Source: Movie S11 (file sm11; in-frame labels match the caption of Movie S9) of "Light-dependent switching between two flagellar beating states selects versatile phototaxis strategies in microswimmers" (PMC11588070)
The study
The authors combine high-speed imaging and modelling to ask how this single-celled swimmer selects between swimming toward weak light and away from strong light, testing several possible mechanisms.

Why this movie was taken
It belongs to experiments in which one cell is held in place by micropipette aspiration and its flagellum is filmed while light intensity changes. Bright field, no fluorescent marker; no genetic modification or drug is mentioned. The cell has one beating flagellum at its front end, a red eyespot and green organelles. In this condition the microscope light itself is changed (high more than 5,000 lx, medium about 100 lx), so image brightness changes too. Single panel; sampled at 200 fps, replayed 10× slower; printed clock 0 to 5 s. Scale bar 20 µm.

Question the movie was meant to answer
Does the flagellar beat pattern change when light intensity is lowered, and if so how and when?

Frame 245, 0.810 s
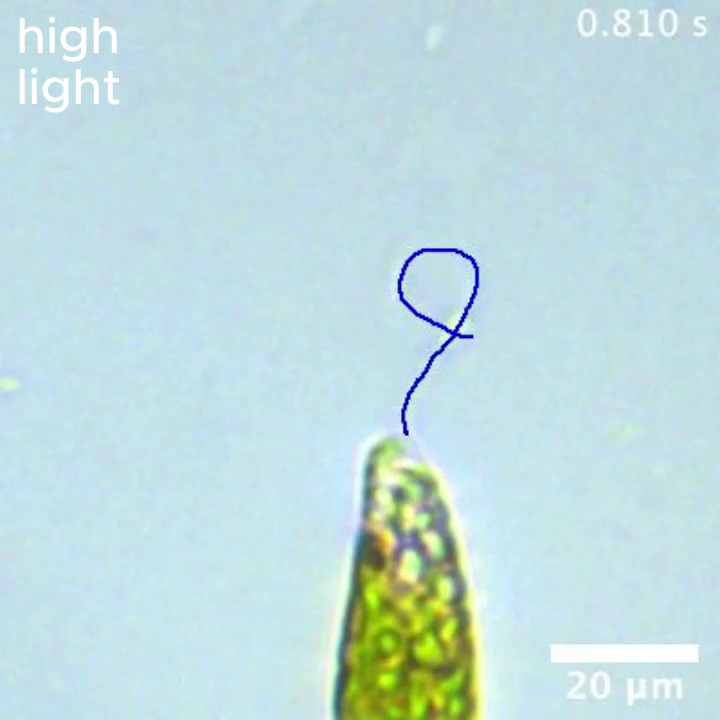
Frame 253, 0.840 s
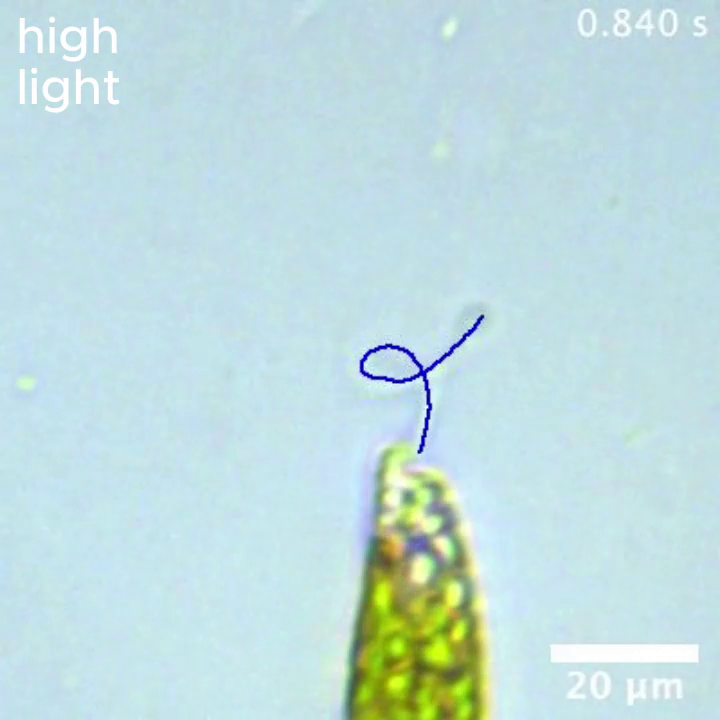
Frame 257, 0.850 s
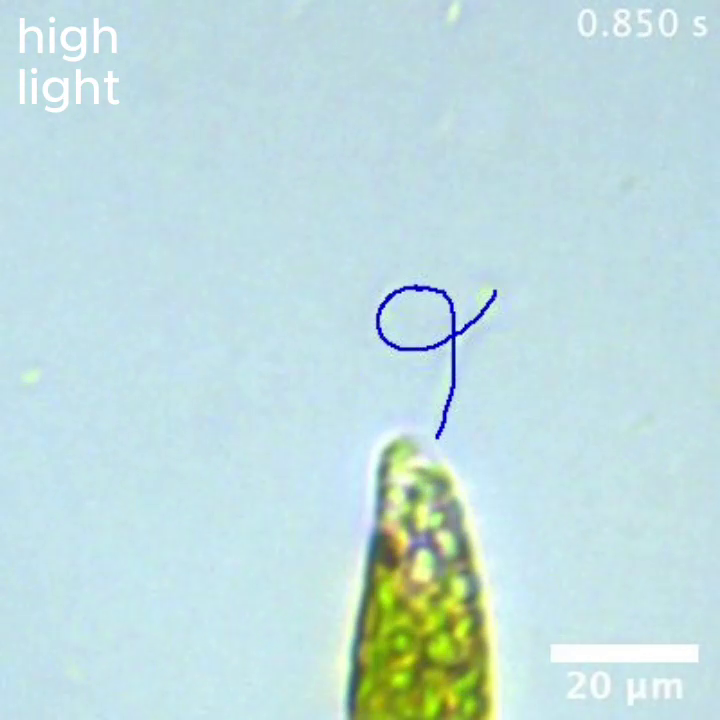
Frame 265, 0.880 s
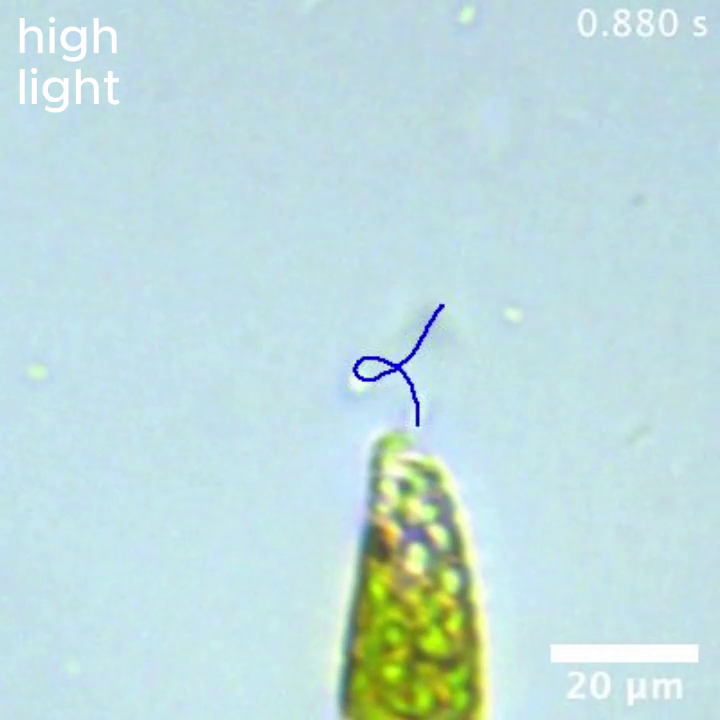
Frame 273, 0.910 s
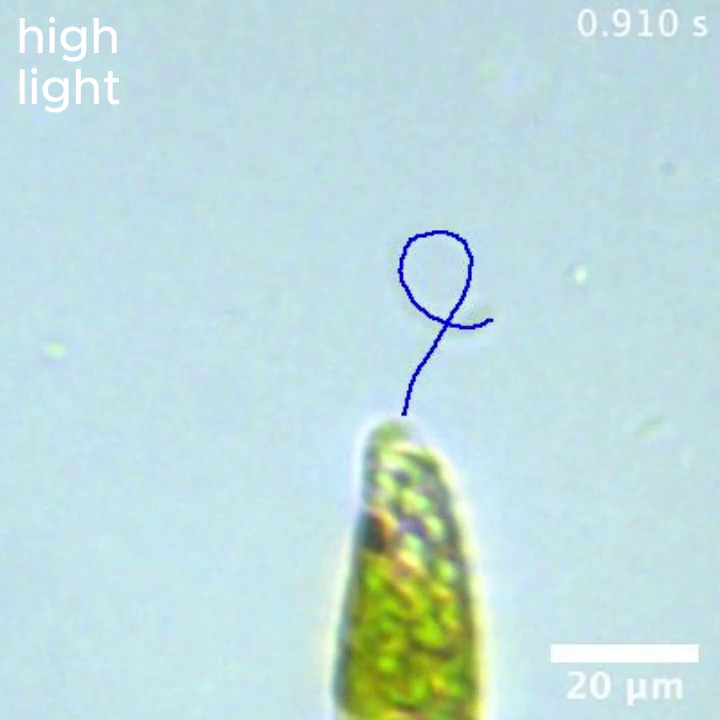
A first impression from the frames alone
The two beats seem to pump fluid in different directions: across the front and forward in high light, rearward past the cell in medium light. Seen: in high light (about 0.79-0.95 s), a particle far ahead drifts away from the cell. A second, near the lasso, is carried sideways away from the eyespot flank. A third, on the eyespot side, moves in toward the flagellum at roughly 60 µm/s. In medium light (1.28-1.71 s and 4.0-4.75 s), the trackable particles ahead run rearward past the front. Inference: the lasso drives a transverse or forward flow suited to turning, while the swept-back loops draw water rearward and would pull the cell forward. The notes record local stirring and later rearward flow separately, but not this contrast. If real, it gives a mechanical readout of the switch that does not depend on seeing the flagellum. Limits: few particles, positions read from still views, unknown depths and uncontrolled pipette suction.

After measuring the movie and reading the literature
Water flow around Euglena flips with its beat
In one held Euglena, specks streamed back past the cell during its swimming stroke but mostly forward and sideways during its turning stroke; whether the flagellum causes the forward drift is untested.

Not tested: there is no cell without a beating flagellum, no controlled suction and no depth for the specks, so what causes each flow is inferred.

Euglena pulls itself through water with one front flagellum. In steady swimming it is swept back along the body; to turn, it is thrown forward as a lasso. A first reader noticed that specks around a held cell moved differently in the two states. The pixels bear this out for this cell. In high light with the lasso, 18 of 21 tracked specks moved forward and 17 of 21 moved away from the eyespot side. In medium light, 31 of 31 moved rearward. Correlation gives mostly the same signs where it is strong, with exceptions at the edges. Two of the reader's three particles were recovered; the one beside the lasso was not. The reversal falls between about 1.0 and 1.26 s, too loose here to separate the beat from the falling lamp.

Other cells help with one half. Specks ran rearward in 6 of 6 tracks before a step to darkness (file sm09) and in 9 of 9 before the lasso in file sm10, 8 of them after that movie's high-light label. So rearward flow accompanies the swimming beat in three cells, even as light rises. The forward half is weaker: 7 of 10 in sm09 after the step, one before the lasso was traced, and 2 of 4 in sm10.

The rearward flow fits a localised force at the cell's front better than drift alone, and speed falls with distance just after the switch, though not later. The high-light flow is nearly uniform and needs no such force. A freely swimming cell lost most of its axial speed in the turning beat, from 74-83 to about 1-20 um/s, then recovered. I infer that turning mainly switches off the axial pull and exposes background drift (about 0.55). Two results go against this: the fitted drift also changes sign, and one turning interval of the free cell may be backward. Active forward pumping stays possible, about 0.25, and an incidental change of chamber or pipette flow, about 0.17.

Scale bars and clocks disagree between movies, so speeds are uncertain at least two-fold.

The source's text passages and its two held-cell figures report beat shape, delay and switching, not flow. Rearward flow in swimming is expected from the lasso-beat work in PMC8075587 and the flow reconstruction it cites. What is left is a modest mechanical readout of a known switch, not a new mechanism.

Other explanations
1. The turning beat really pumps water forward and across (first reader's inference). Probability 0.25. For: 18/21 forward here; 7/10 forward after the step in file sm09; timing near the beat switch; one possibly backward bin in sm03. Against: near-uniform high-light field with no decay; file sm10 lasso phase 2 forward, 2 rearward; 2 rearward and 1 neutral of 10 in sm09, one of its forward tracks (1.0-1.3 s) comes before the lasso trace at 1.67 s, and its correlation peaks in darkness are mixed, with far-C rearward at z 20, 7 and 12 in some windows.
2. Ambient or suction-driven flow changed when the operator changed the lamp; the beat is incidental. Probability 0.17. For: uniform drift alone explains 28% and 74% with opposite signs; suction uncontrolled; beat and lamp change together here. Against: rearward flow goes with the swim beat in two more cells, including sm10 after its lamp rose.
3. Stage motion, tracking or brightness artefact. Probability 0.03. Against: the cell creeps far less than particles move; file sm09 changes under unchanged red imaging light.
4. Light heats the fluid. Not tested; the step in sm09 is from about 50 lx to dark, too weak to expect this.

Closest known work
PMC8075587 (opened at passages; Cicconofri 2021 eLife) is the nearest paper opened besides the source: capillary-held Euglena, spinning-lasso swimming beat, swimming simulations. It cites Giuliani et al. 2021, Phys Rev E, 'How Euglena gracilis swims: flow field reconstruction and analysis' (not opened), where swimming flow is computed from measured shapes. So rearward propulsive flow in swimming is expected and not new. Left as new: a tracer contrast between swim and turn beats, in one cell with one partial repeat.
PMC11588070 (opened; source): same two beats, with swimming and turning roles; no flow in the parts read.
PMC7014799 (not opened): micropipette force sensing of Chlamydomonas, a kindred mechanical readout.
PMC5325543 (not opened): photophobic motions of Euglena, including on-site rotation.
Tsang et al. 2018, beat switching (not opened; named in the source's references).

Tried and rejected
Runs at checks returned nothing and were replaced. In file sm10 most automatic tracks were cell granules; after excluding the body 13 remained. Correlations for sm10, sm08 and sm09 often sit at the minimum-shift limit or below z 5, with mixed signs; they are not used as support. sm09 was redone by tracking, giving only 17 usable tracks, 16 of them ahead. Signed axial speed in sm03, within-stroke oscillation and particle depth were not measured, and no calls remain.

